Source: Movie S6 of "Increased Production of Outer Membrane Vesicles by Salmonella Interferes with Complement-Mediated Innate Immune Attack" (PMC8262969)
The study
The authors purify outer membrane vesicles (OMVs, shed membrane particles) from Salmonella Typhimurium SL1344 strains lacking flagellins and selected outer membrane proteins, count them by nanoparticle tracking analysis (NTA), and test how they interact with human complement components.

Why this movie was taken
It is one of a set comparing OMVs from a quadruple mutant (ΔpagC ΔrckΔompX ΔpgtE) carrying an empty vector, a PagC plasmid or an Rck plasmid, each filmed in scatter mode and in fluorescence mode. This one is fluorescence NTA (ZetaView) of OMVs from the mutant induced to express Rck. Purified OMVs, in suspension, were incubated with purified human Factor H, washed, then given goat anti-Factor H and an Alexa Fluor 488 secondary antibody; the fluorescence is meant to report Factor H on particles. Single greyscale panel, no cells; frame interval and scale are not given. The frames carry no label, so strain and mode rest on the caption.

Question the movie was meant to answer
Is Factor H signal detectable on OMVs from the Rck-expressing mutant, and on how many particles?

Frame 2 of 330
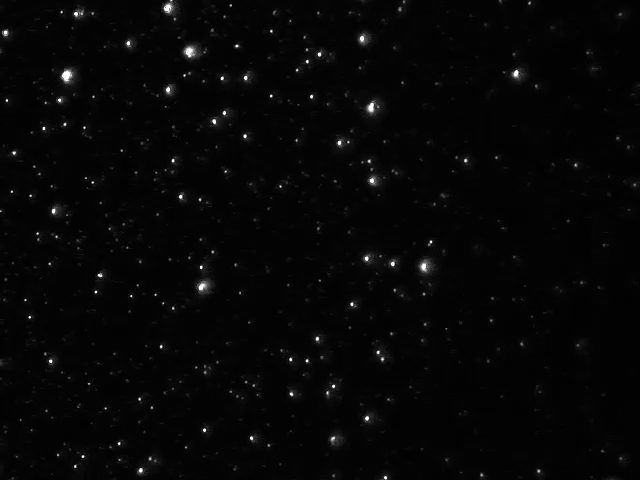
These particles should be outer membrane vesicles, small spheres that Salmonella pinches off from its outer membrane, carrying LPS and outer membrane proteins on their surface. In this mutant, PagC, Rck, OmpX and the protease PgtE are gone, and Rck, a small β-barrel protein, is restored from a plasmid. In other work, Rck on whole bacteria binds Factor H, the serum regulator that speeds decay of the alternative-pathway C3 convertase and helps Factor I inactivate C3b. A vesicle displaying Rck could therefore keep this protection for itself, or draw Factor H away from the parent cell. Here purified Factor H has already been added and washed, so the movie probes what stayed bound, not binding as it happens.

Signal is already present on many separate particles: a few dozen are strong and many more are faint. This range probably reflects unequal vesicle size, Rck load or Factor H occupancy, and the brightest, haloed ones may be clusters; the glare does not measure vesicle size. Fewer and dimmer particles toward one side may only mean uneven illumination or focus. Antibody aggregates or nonspecific binding could also shine, so specificity needs the vector control, and the labelled fraction needs the scatter count.

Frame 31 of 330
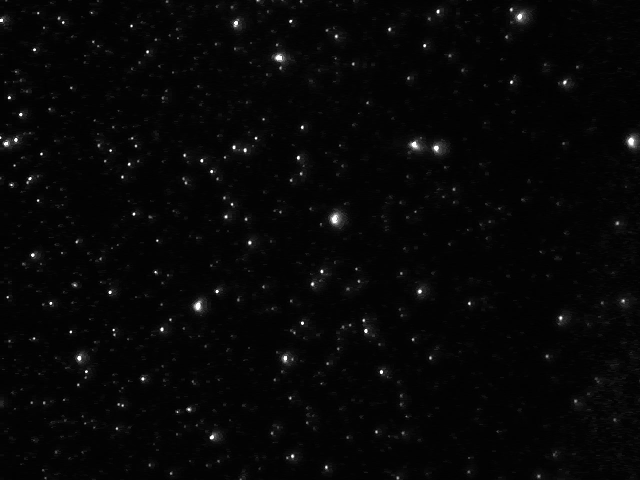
The vesicles stay suspended and hold on to their Factor H signal: the same labelled particles can be followed to frame 30, each jittering independently while all drift slowly toward the upper edge, as expected for Brownian motion with weak bulk flow. They stay dispersed, with no progressive clumping. Between frames 15 and 16 the whole constellation jumps nearly twice as far as it drifted over the previous 14 frames, and particles are also displaced relative to one another more than over nine consecutive frames. The camera probably paused while the vesicles kept drifting and diffusing. One particle flickers strongly, then stays very bright from frame 16, probably because a vesicle cluster or antibody aggregate moved into the light sheet or turned within it; new Factor H binding is unlikely after the wash.

At frame 31 an almost entirely new population is present, probably because the instrument stepped to another position in the cell, so it does not mean vesicles lost label. This second sample again holds a few strong and many faint particles, making the signal a property of the suspension rather than one local clump. Faint particles remain sparser on the same side, supporting uneven illumination or focus. Rck dependence is still untested here.

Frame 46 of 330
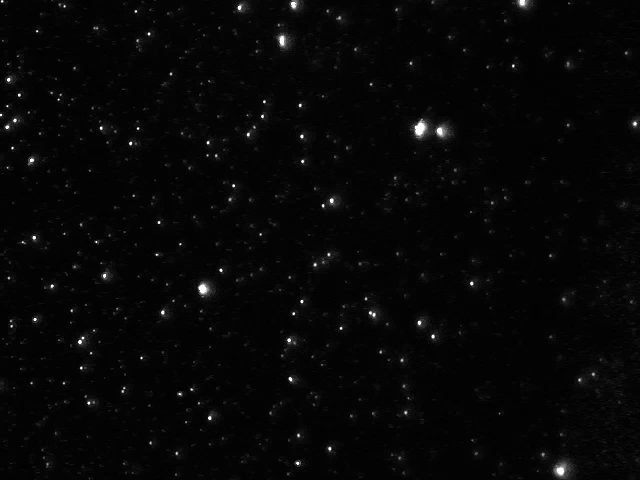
The vesicles stay dispersed and keep their Factor H signal. The same constellation of particles can be followed throughout, with no field-wide fading and no progressive clumping. They drift slowly together until frame 45, then by frame 46 have jumped about one and a half times as far as in the previous 14 frames, carrying one strong particle in across the lower edge. The jump comes 15 frames after the population change, as before, and particles also spread relative to one another across it. A recording pause, with drift and Brownian motion continuing unseen, explains both better than a pulse of flow, which would mainly shift them together.

Individual strong particles brighten and dim repeatedly and out of step: a central one dims, recovers and dims again, while one of a close pair weakens and then flares. A typical particle changes by about 15 per cent from one frame to the next, and about one step in six exceeds 1.5-fold. Such quick, reversible changes argue against Factor H release or bleaching. In one frame a particle diffuses only a small fraction of its spot width, so wandering through the light sheet is too slow for the fastest part; tumbling of irregular particles is likelier. Rotation should change scattered light more than emission from many fluorophores, so leaked scatter could contribute. Any single frame misclassifies some particles near the detection threshold, and the labelled fraction needs averaging over frames.

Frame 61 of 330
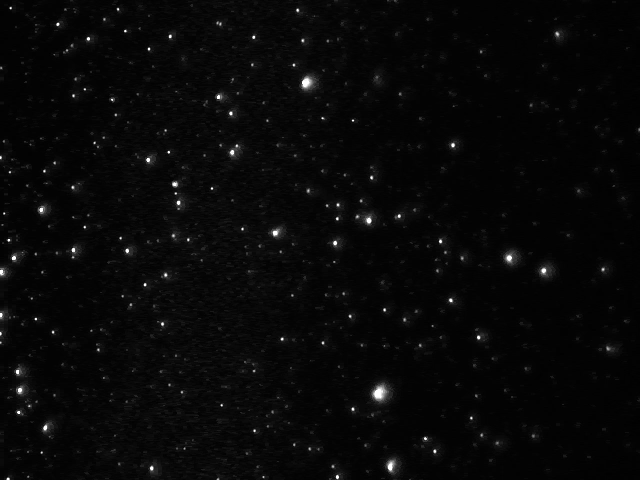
The vesicles keep their Factor H signal until the instrument samples a new part of the suspension. For most of the interval the same particles can be followed, drifting slowly together without clumping. Their flicker continues: both members of the close pair dim, flare together, then one weakens while the other stays strong a few frames longer. Repeated rises and falls again favour tumbling over Factor H loss.

The population is then replaced abruptly between frames 60 and 61, as at frame 31. Two replacements 30 frames apart are what stepping would give; if the rhythm holds, 330 frames would be eleven positions, a common ZetaView setting. A third sample with strong and faint particles strengthens the case that labelling is spread through the suspension. It also shows a grainy haze in a band left of centre that was not there before, more likely stray laser light at this position than free antibody, which should spread through the fluid. Positions, not successive frames, are the nearly independent counts. Particles remain sparser on the same side, pointing to optics. Neither Rck dependence nor the labelled fraction is resolved here.

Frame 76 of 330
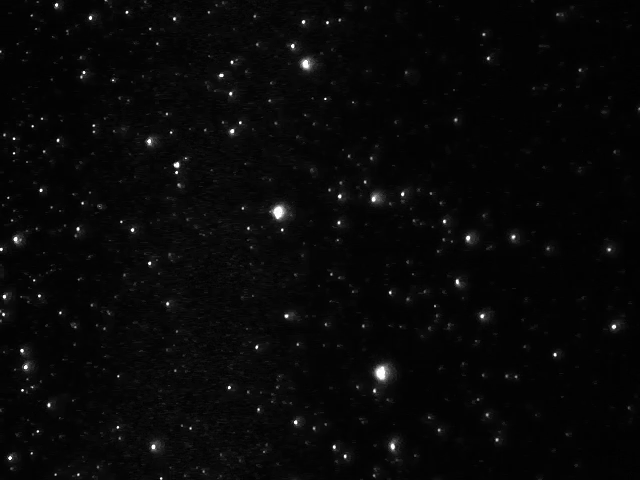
The vesicles in this third sample stay suspended and labelled. The same particles can be followed throughout, with no field-wide loss of Factor H signal and no progressive clumping. They creep together toward the upper edge until frame 75, then by frame 76 have jumped about one and a half times as far as in the previous 14 frames, spreading relative to one another as well. This third mid-position jump again falls 15 frames after a population change. It fits a recording pause equal to about 20 frames of drift and diffusion, rather than anything the vesicles do.

Individual particles again change independently. One below the centre flares and fades, the right-hand pair falls out of step, and one near the centre looks elongated for several frames before becoming very bright. It may be a cluster turning in the light sheet, or two particles passing; binding of new Factor H is unlikely after the wash. Since particles can become strong within a frame or two, brightness at one moment is a poor measure of how much Factor H a vesicle carries.

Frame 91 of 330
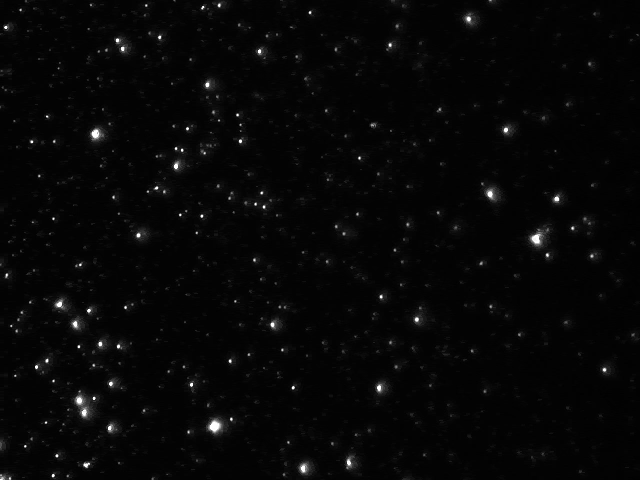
The vesicles keep their Factor H signal until the instrument samples a fourth part of the suspension. The same particles persist to frame 90, drifting slowly together without clumping, and a new population is present at frame 91. This third replacement, again 30 frames after the last, fits the predicted stepping. From frame 76 the vesicles resume the same slow drift as before the jump, so no faster current persisted.

The central particle that looked elongated dims, recovers strongly by frame 86, then weakens and looks elongated again. That recurrence favours a vesicle cluster or antibody aggregate tumbling in the light sheet over two particles passing by chance, and argues against Factor H loss.

The fourth sample again holds strong and faint particles, so labelling is found at every position so far. Strong ones also occur on the side where faint ones remain sparse, as expected if optics lower detection there. Rck dependence still needs the vector control.

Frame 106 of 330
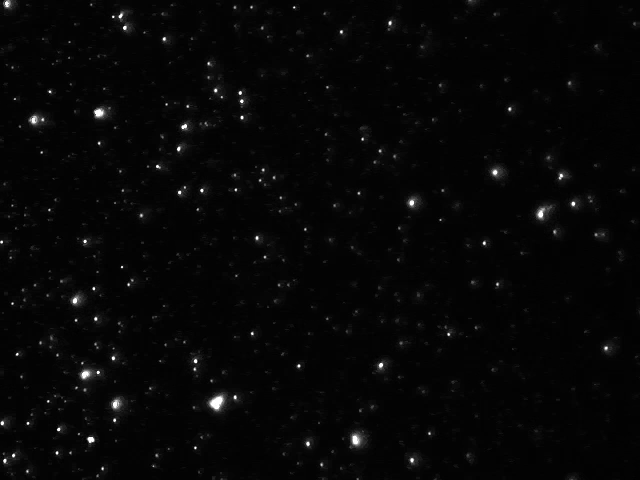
The vesicles in this fourth sample stay dispersed and keep their Factor H signal, with no field-wide fading and no progressive clumping. They creep together toward the upper edge until frame 105, then by frame 106 have jumped about one and a half times as far as in the preceding 14 frames. This is the fourth such jump, each 15 frames after a population change, so it is locked to the instrument's cycle. The vesicles also spread relative to one another across it, by about as much as 20 frames of Brownian motion would give. That favours a pause in recording midway through each position over a flow pulse.

Labelled particles still flicker out of step: a strong one in the upper left dims by frame 93 and recovers by 103, while one of a lower-left pair fades as a neighbour brightens. The brightest particle stays strong, but at times looks two-lobed or irregular, probably a vesicle cluster or antibody aggregate. One such object may count once while carrying label from several vesicles, so particle counts need not equal vesicle counts.

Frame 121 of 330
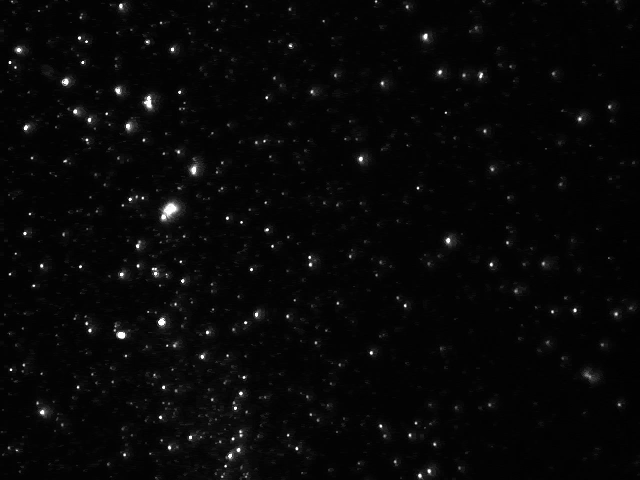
The vesicles in the fourth sample keep their Factor H signal through frame 120, creeping together toward the upper edge at their earlier pace without clumping. At frame 121 an almost entirely new population is present, the fourth replacement at 30-frame spacing, as stepping predicts. Strong and faint labelled particles have now appeared at five positions.

The brightest particle of the fourth sample changes shape as well as brightness: it is notched at frame 111, narrower and weaker by 113 to 116, then large and rounded at 119. That favours an irregular vesicle cluster or antibody aggregate turning in the light sheet, since lost Factor H would not return after the wash. A lower-left neighbour flares around frames 109 to 110 and fades again, whereas one toward the right climbs from almost nothing at 106 to strong by 112 and stays so, probably having moved into the light sheet.

The fifth sample has a dense patch of small particles near its lower edge. Local crowding or a loose aggregate could explain it, so counts may vary between positions. Rck dependence remains untested.

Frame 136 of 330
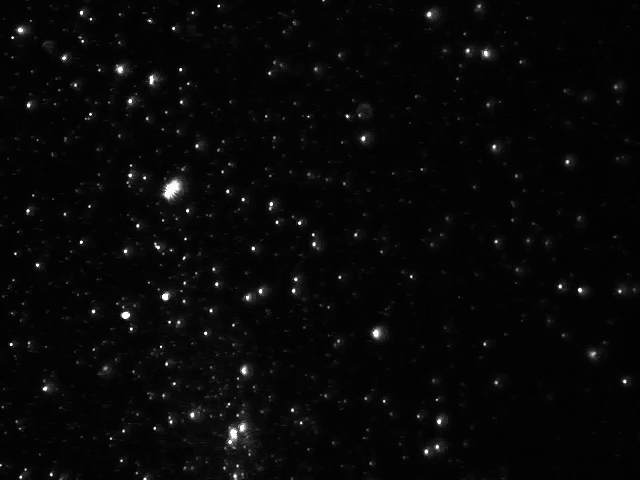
The vesicles of the fifth sample stay suspended and keep their Factor H signal, without field-wide fading or progressive clumping. They creep together toward the upper edge until frame 135, then by frame 136 have jumped about one and a half times as far as in the previous 14 frames. This fifth mid-position jump again fits a recording pause in the instrument's cycle.

The dense patch near the lower edge travels with the rest of the field and neither tightens nor disperses visibly. That favours locally crowded particles or a loose aggregate carried in the fluid over material stuck to the cell wall.

Single particles still flicker: one toward the lower right almost vanishes at frame 131 and is strong again by 133, too reversible for Factor H loss. The brightest object goes from two-lobed to fringed, consistent with a tumbling cluster or aggregate. Fringes suggest interference, so scattered laser light is probably reaching the camera, and its brightness may not report Factor H alone. The vector companion movies support this: bright objects reshape like this when vector OMVs are filmed in scatter mode, but keep a steady outline in fluorescence mode.

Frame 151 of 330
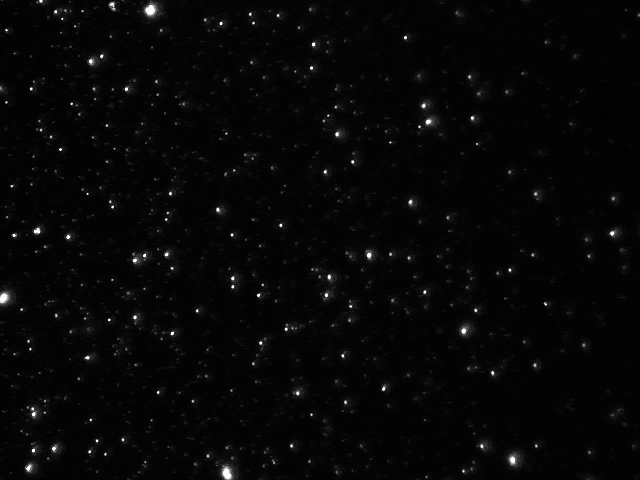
The vesicles of the fifth sample keep their Factor H signal and stay dispersed through frame 150, creeping only slightly toward the upper edge. At frame 151 a new population is present, the fifth replacement on the 30-frame rhythm, so labelled particles have now appeared at six positions.

The dense patch holds together until the step, and the sixth sample has no comparable patch. Crowding was therefore local to one position, which could bias its count if neighbouring vesicles merge or an aggregate is scored as several particles.

The brightest object shrinks at frame 139, is two-lobed at 141, large and rounded at 146, and spiky at 149. Its repeated shape changes further support a tumbling cluster or aggregate, with leaked scatter still possible. A strong particle right of centre fades at 139, returns for frame 141 alone and fades again. That flash is too brief for diffusion through the light sheet and too reversible for Factor H loss, so tumbling is likelier. Rck dependence and the labelled fraction remain unresolved.

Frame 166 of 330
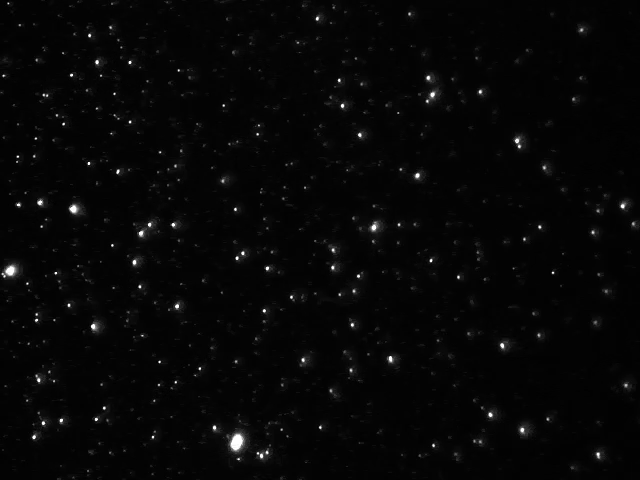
The vesicles of the sixth sample stay dispersed and keep their Factor H signal, with the same particles traceable from frame 151 to 166 and no field-wide fading. They creep together toward the upper edge until frame 165, then by frame 166 have jumped more than two and a half times as far as in the preceding 14 frames, farther than at any earlier position. The particles also spread more relative to one another than at earlier jumps, so this sixth mid-position pause was probably longer, about 30 frames' worth or more.

Neighbouring particles peak at different times: one in the lower left is weak at frame 151, strong from 153 to 160, then dims, while another above it peaks at 161, dips and recovers. Staggered peaks favour separate tumbling or movement through the light sheet over a shared change in illumination. A strong particle right of centre dims by 155 and flickers weakly afterward, partly recovering at 165; drifting partly out of the sheet or turning is likelier than bleaching or Factor H loss. Rck dependence remains untested.

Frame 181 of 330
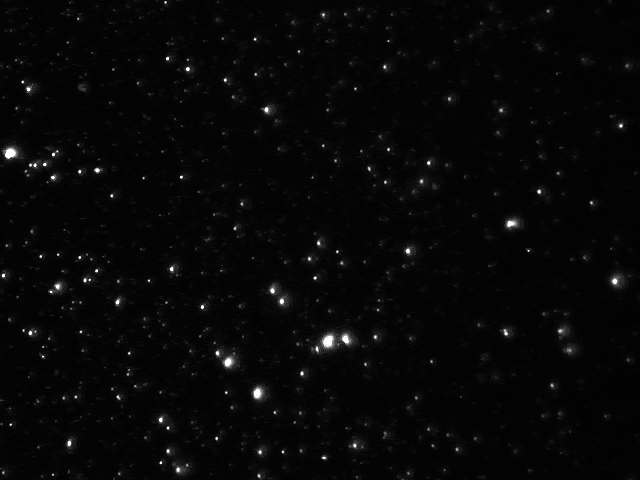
The vesicles of the sixth sample keep their Factor H signal and stay dispersed through frame 180, creeping slowly together toward the upper edge at their earlier pace. At frame 181 the instrument has reached a new population, the sixth replacement on the 30-frame rhythm, and labelled particles have now appeared at seven positions.

Single particles still change on different timescales. One left of and below the centre flares for frame 169 alone, which fits tumbling. The central one dims, recovers by 176 and dims again. One toward the upper right strengthens by 173 and stays strong, moving slightly downward while its neighbours drift up. It is probably a cluster or aggregate entering the light sheet, settling or carried by a different fluid layer. The brightest object alternates between rounded and elongated, again suggesting a turning cluster or aggregate.

The seventh sample has several strong particles close together, including a very bright pair. Chance proximity or a loosely associated cluster could explain them, and one frame cannot distinguish these. Rck dependence remains untested.

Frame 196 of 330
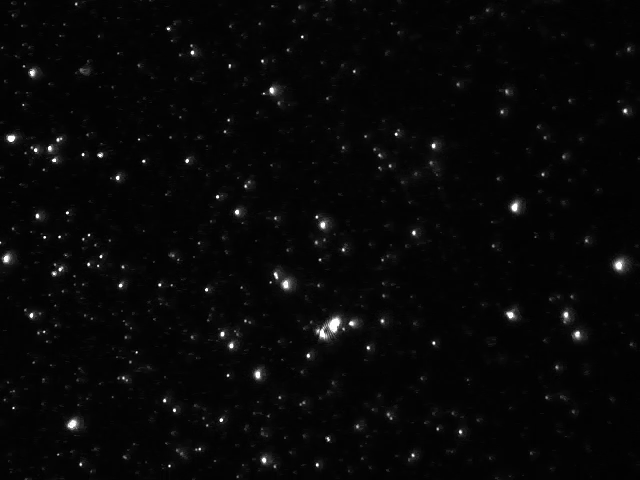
The vesicles of the seventh sample stay dispersed and keep their Factor H signal, with the same particles traceable throughout. They creep together toward the upper edge until frame 195, then by frame 196 have jumped more than one and a half times as far as in the preceding 14 frames. This seventh mid-position jump again fits a recording pause in the instrument's cycle.

The bright pair proves to be a row of three, whose members peak at different times but keep their spacing as they drift. That fits a loose assembly, but other neighbours keep their spacing too, so chance proximity remains possible. Neither member of the pair has merged with the other. At frame 196, fine stripes cross the space between the brightest member and its weaker left neighbour. Separate fluorophores do not emit coherently, so if these are interference fringes, scattered laser light is probably reaching the camera, and some strong signals may overstate bound Factor H.

One particle toward the lower left strengthens over frames 183 to 185 and stays strong, while another weakens and stays weak, probably by drifting through the light sheet. Rck dependence remains untested.

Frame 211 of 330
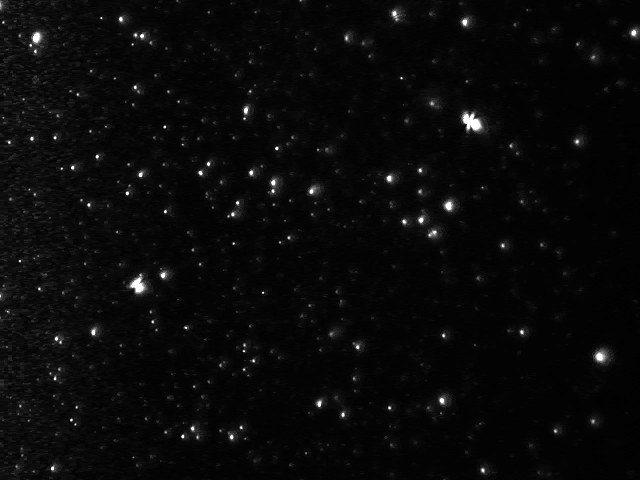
The vesicles of the seventh sample keep their Factor H signal and stay dispersed through frame 209, creeping slightly toward the upper edge. By frame 211 the instrument has stepped to a new population, the seventh replacement on the 30-frame rhythm, and labelled particles have now appeared at eight positions.

In the row of three, the brightest member swells at frame 199, then dims as its right neighbour brightens to match it by 206 to 209. They neither merge nor separate, and the stripes beside them fade within a few frames, so that fringing was transient. Another particle toward the right collapses at 201 to 203 and is very bright again by 206, too reversible for Factor H loss.

The eighth sample contains two very bright, notched objects, probably clusters or aggregates. A grainy haze also covers one side. Being local, it is more likely stray laser light than free antibody left in suspension, and it could hide weakly labelled vesicles or add false counts. Rck dependence remains untested.

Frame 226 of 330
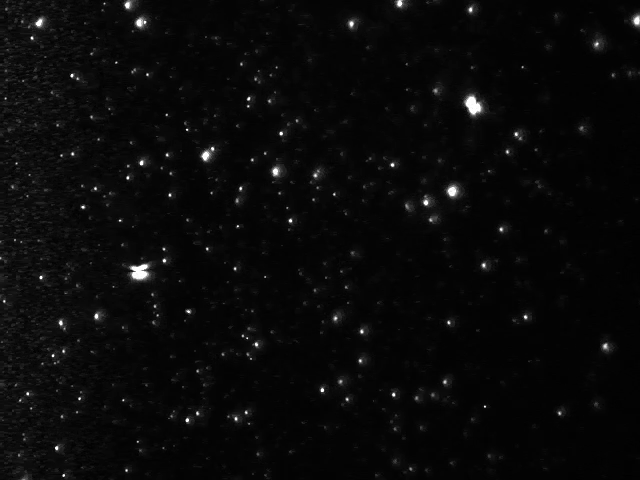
The vesicles of the eighth sample stay suspended and keep their Factor H signal, with the same particles traceable throughout, no field-wide fading and no progressive clumping. They creep together toward the upper edge until frame 225, then by frame 226 have jumped one and a half times as far as in the preceding 14 frames, the eighth mid-position jump on the instrument's cycle.

The two brightest objects reshape independently. One goes from notched to star-like, to a four-lobed cross by 219 to 221, then compact and two-lobed; the other ends as two flattened, stacked lobes. Fixed lens aberration would not change this way, so each is probably a tumbling vesicle cluster or antibody aggregate. Lobes and spokes that change from frame to frame are what interference of scattered laser light would give; a bright object glowing only by fluorescence should hold a steadier outline.

A particle left of centre dims at 213, swells at 216 and dims again, too reversible for Factor H loss. The haze persists along one side without spreading, which still favours stray light over free antibody. Rck dependence remains untested.

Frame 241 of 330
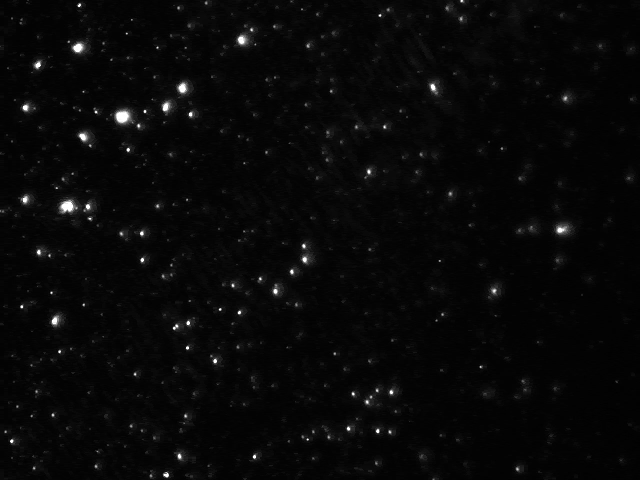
The vesicles of the eighth sample keep their Factor H signal and stay dispersed through frame 239, creeping only slightly toward the upper edge. By frame 241 the instrument has stepped to a new population, the eighth replacement on the 30-frame rhythm, so labelled particles have now appeared at nine positions.

The lower-left bright object opens from stacked lobes into a star at 229, narrows by 231 to 233, becomes a star again at 236, and is broad and lobed at 239. Returning to similar outlines fits a tumbling cluster or aggregate better than one breaking up. A particle above it fades at 231 and is stronger than before by 239, again too reversible for Factor H loss.

The grainy haze vanishes with the step, supporting stray light at that position over free antibody throughout the suspension. The ninth sample instead shows faint diagonal background stripes, probably interference from leaked laser light, which could obscure weakly labelled vesicles. Its strong particles are crowded in one region, so counts may be uneven. Rck dependence remains untested.

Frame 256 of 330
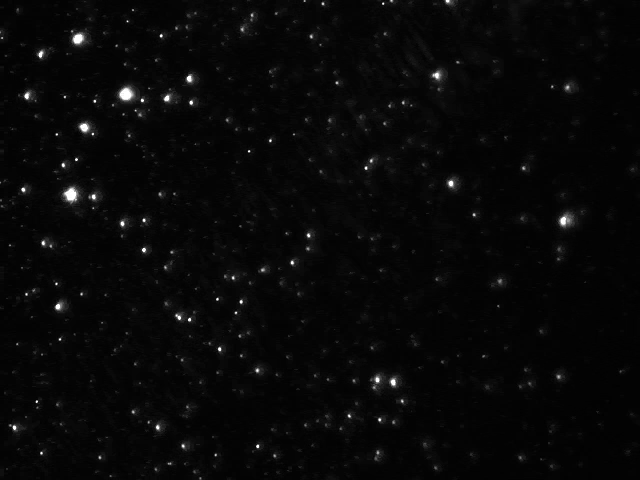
The vesicles of the ninth sample stay suspended and keep their Factor H signal, with most strong particles traceable and no field-wide fading or progressive clumping. They creep together toward the upper edge until frame 255, then by frame 256 have jumped one and a half times as far as in the preceding 14 frames, the ninth mid-position jump on the instrument's cycle. Both drift and jump are smaller than at most earlier positions, so bulk flow has slowed.

The brightest particle collapses by frame 243, recovers strongly from 244 to 246, and leaves only faint specks from 248 to 255. A very bright particle is present nearby at 256, displaced about twice as far as its neighbours since 241. Because recording paused just before it appeared, a second particle may have entered the light sheet unseen, or the first may have moved and brightened; the frames cannot settle which. The first probably turned or left focus, though label loss cannot be excluded.

The diagonal stripes stay put while vesicles drift past, so they belong to the optics, not the suspension. Rck dependence remains untested.

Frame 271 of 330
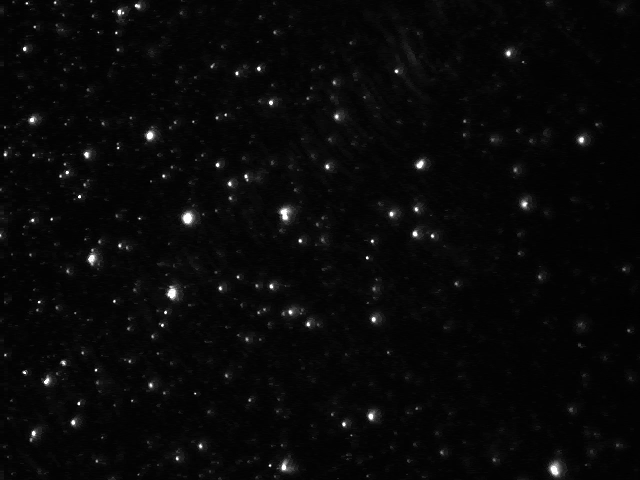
The vesicles of the ninth sample keep their Factor H signal and stay dispersed through frame 270, creeping slowly toward the upper edge. At frame 271 the instrument has stepped again, the ninth replacement on the 30-frame rhythm, and labelled particles have now appeared at ten positions.

The brightest object, lobed at 259 to 261 and then large and rounded, travels steadily upward four to five times as far as most neighbours. Such one-way motion fits a large cluster or aggregate rising through the fluid, or one carried in a faster fluid layer, rather than diffusion. A single vesicle sharing the neighbours' layer would be expected to keep their pace.

A particle below and to its right flares at 261 and dims by 262, brief enough to favour tumbling. Diagonal stripes reappear in the tenth sample in much the same place, confirming an optical origin. Rck dependence remains untested.

